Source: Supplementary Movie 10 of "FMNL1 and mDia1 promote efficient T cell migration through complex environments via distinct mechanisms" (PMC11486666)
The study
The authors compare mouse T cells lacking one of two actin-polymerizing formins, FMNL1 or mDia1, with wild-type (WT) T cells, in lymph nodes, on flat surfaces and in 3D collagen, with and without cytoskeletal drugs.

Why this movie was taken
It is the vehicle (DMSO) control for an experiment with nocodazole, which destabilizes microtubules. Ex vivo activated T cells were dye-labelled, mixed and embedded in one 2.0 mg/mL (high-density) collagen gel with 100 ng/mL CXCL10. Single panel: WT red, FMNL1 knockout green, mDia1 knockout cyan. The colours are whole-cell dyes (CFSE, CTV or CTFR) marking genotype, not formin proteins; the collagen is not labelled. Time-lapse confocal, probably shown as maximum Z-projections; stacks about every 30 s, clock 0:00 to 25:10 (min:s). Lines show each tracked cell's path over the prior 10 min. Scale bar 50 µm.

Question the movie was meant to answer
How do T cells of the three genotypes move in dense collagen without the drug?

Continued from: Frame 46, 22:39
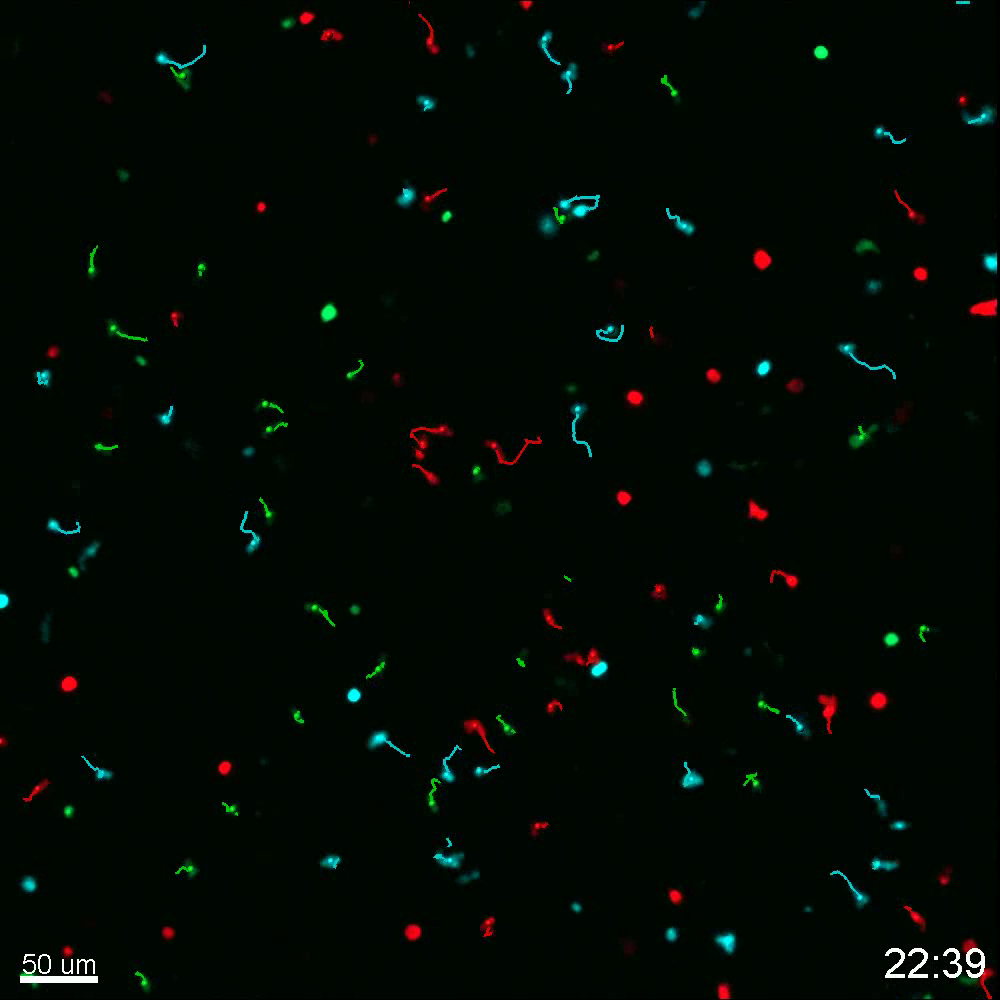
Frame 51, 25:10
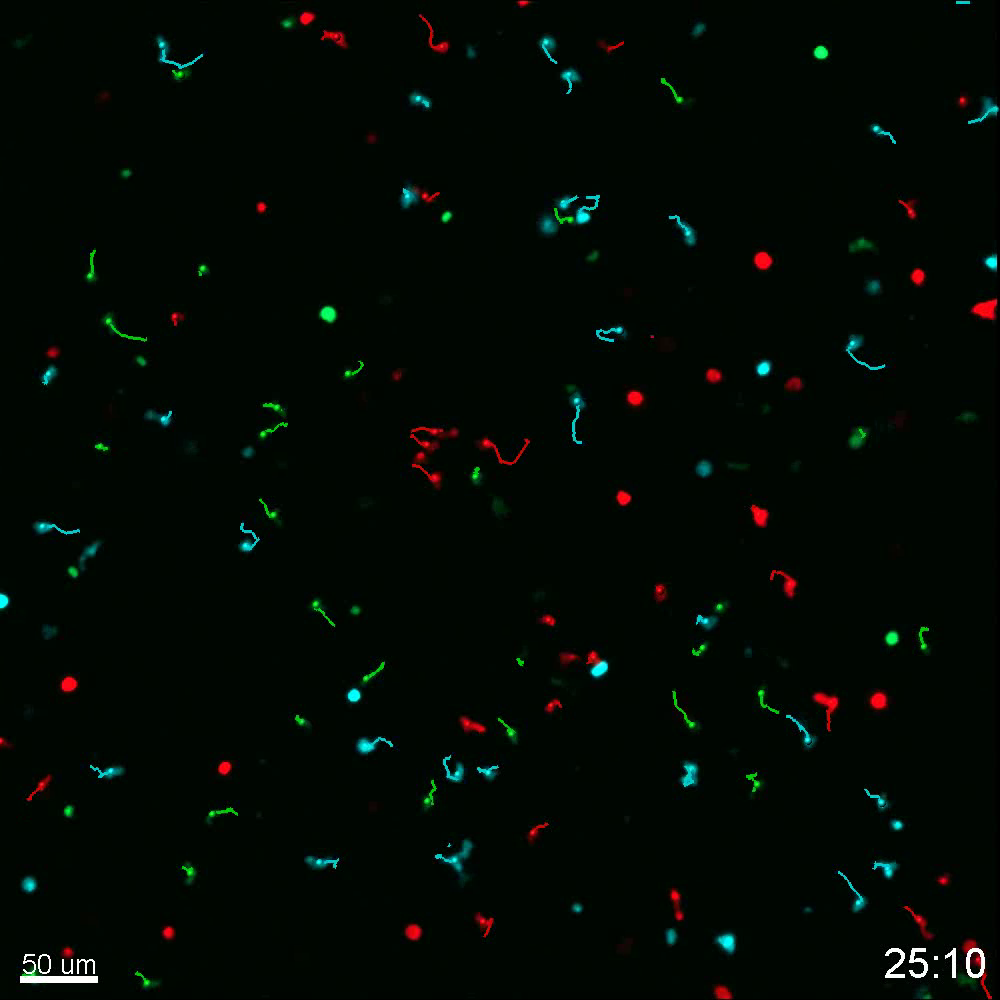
The population ends as it has run, with brief advances separated by turns and probing rather than all cells streaming one way. An FMNL1-knockout cell at lower left, earlier confined to short wiggles, gains about 13 µm, mostly after 23:40, so slow cells of this genotype can still produce a burst. Several mDia1-knockout cells add only 7–9 µm, one turning sharply. Another, below the centre, spreads into branched arms with little travel, so protrusions still form without mDia1 but probably compete.

The round WT cell near the bottom that had earlier extended and withdrawn a process stretches again by 23:40, in a new direction, and forms two unequal lobes joined by a thin bridge by 24:40. It is probably pushing part of its body through a narrow pore; its earlier retracted extension makes division less likely, though division or overlap in projection cannot be excluded. Some round cells may therefore be quiescent rather than dead. Many others, of all three genotypes, stay inert.

With microtubules intact, all three genotypes explore and intermittently invade dense collagen. Ranking them needs all-cell speed and persistence measurements.

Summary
Activated T cells crawl through dense collagen in bouts. A cell extends protrusions, one becomes the front, and the body follows until it stalls or turns. In general, actin pushes the front and actomyosin squeezes cell contents through pores, but this movie shows only shape and path. At 0:00 many cells of all three genotypes are elongated or branched. By 3:01 some of each are travelling. An FMNL1-knockout cell reaches about 42 µm net by 9:34 and stalls, while mDia1-knockout movers reach 32–36 µm and a WT mover about 28 µm by then. From 12:35 to 16:07 some probing cells commit to a direction and others double back. Several WT cells send a process out first and then shift their bright internal spot 7–10 µm into it (13:35–14:06, 22:09–22:39). The spot tends to trail the body in WT movers but not consistently in mDia1-knockout movers; it may mark organelles near the centrosome. By 25:10 there is no strong common direction, so CXCL10 gives no evident guidance here, whereas many round cells of all genotypes have stayed still throughout.

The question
Partly answered. With microtubules undisturbed by drug, cells of all three genotypes move intermittently, changing shape, pausing, turning and reversing, so neither formin alone is indispensable. The tracks at 6:02, 12:35, 19:08 and 25:10 show this best. Tracking all detectable cells, roughly 40–60% of each genotype shift less than 3 µm in ten minutes, and the moving cells average about 1.7–2.0 µm per minute with overlapping spreads. Over the first ten minutes, 5 WT, 8 FMNL1-knockout and 7 mDia1-knockout cells (of 40–44 each) travel more than 15 µm; from about 9:34 to 19:38 only mDia1-knockout cells do (7 of 41). Long late paths are thus rare in WT as well as FMNL1-knockout cells, so the movie does not show a defect specific to losing FMNL1. One gel is too little to rank them; replicate gels are needed. The movie alone cannot reveal nocodazole's effect.

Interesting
1. Bright WT cells on the right keep changing between forked, star-like and compact forms, yet each creeps 18–21 µm in its best ten minutes before slowing or turning. They therefore have some traction, and their many fronts may compete. I am confident of the behaviour, not the cause. Imaging labelled nuclei, F-actin and collagen together, in dense and loose gels, would show what stops them.

2. Some cells of both knockout genotypes double back almost along their own paths, including an FMNL1-knockout cell by 12:35. They may meet a dead end and reuse an opened channel. I am fairly sure of the reversals and unsure about channels. Collagen reflection imaging could show whether a passage persists and whether other cells use it.

3. The largest, brightest inert spheres are mostly WT, but counting all inert round cells gives 14 WT, 12 mDia1-knockout and 7 FMNL1-knockout. In the study's untreated dense-gel movie, with the dyes reassigned, WT has the smallest share, so the excess here probably reflects dye or preparation rather than genotype. One WT sphere near the bottom extends, retracts and then becomes two-lobed by 24:40, so not all are dead. I am confident of the counts, unsure of their state. A viability dye and DNA labelling would test this.

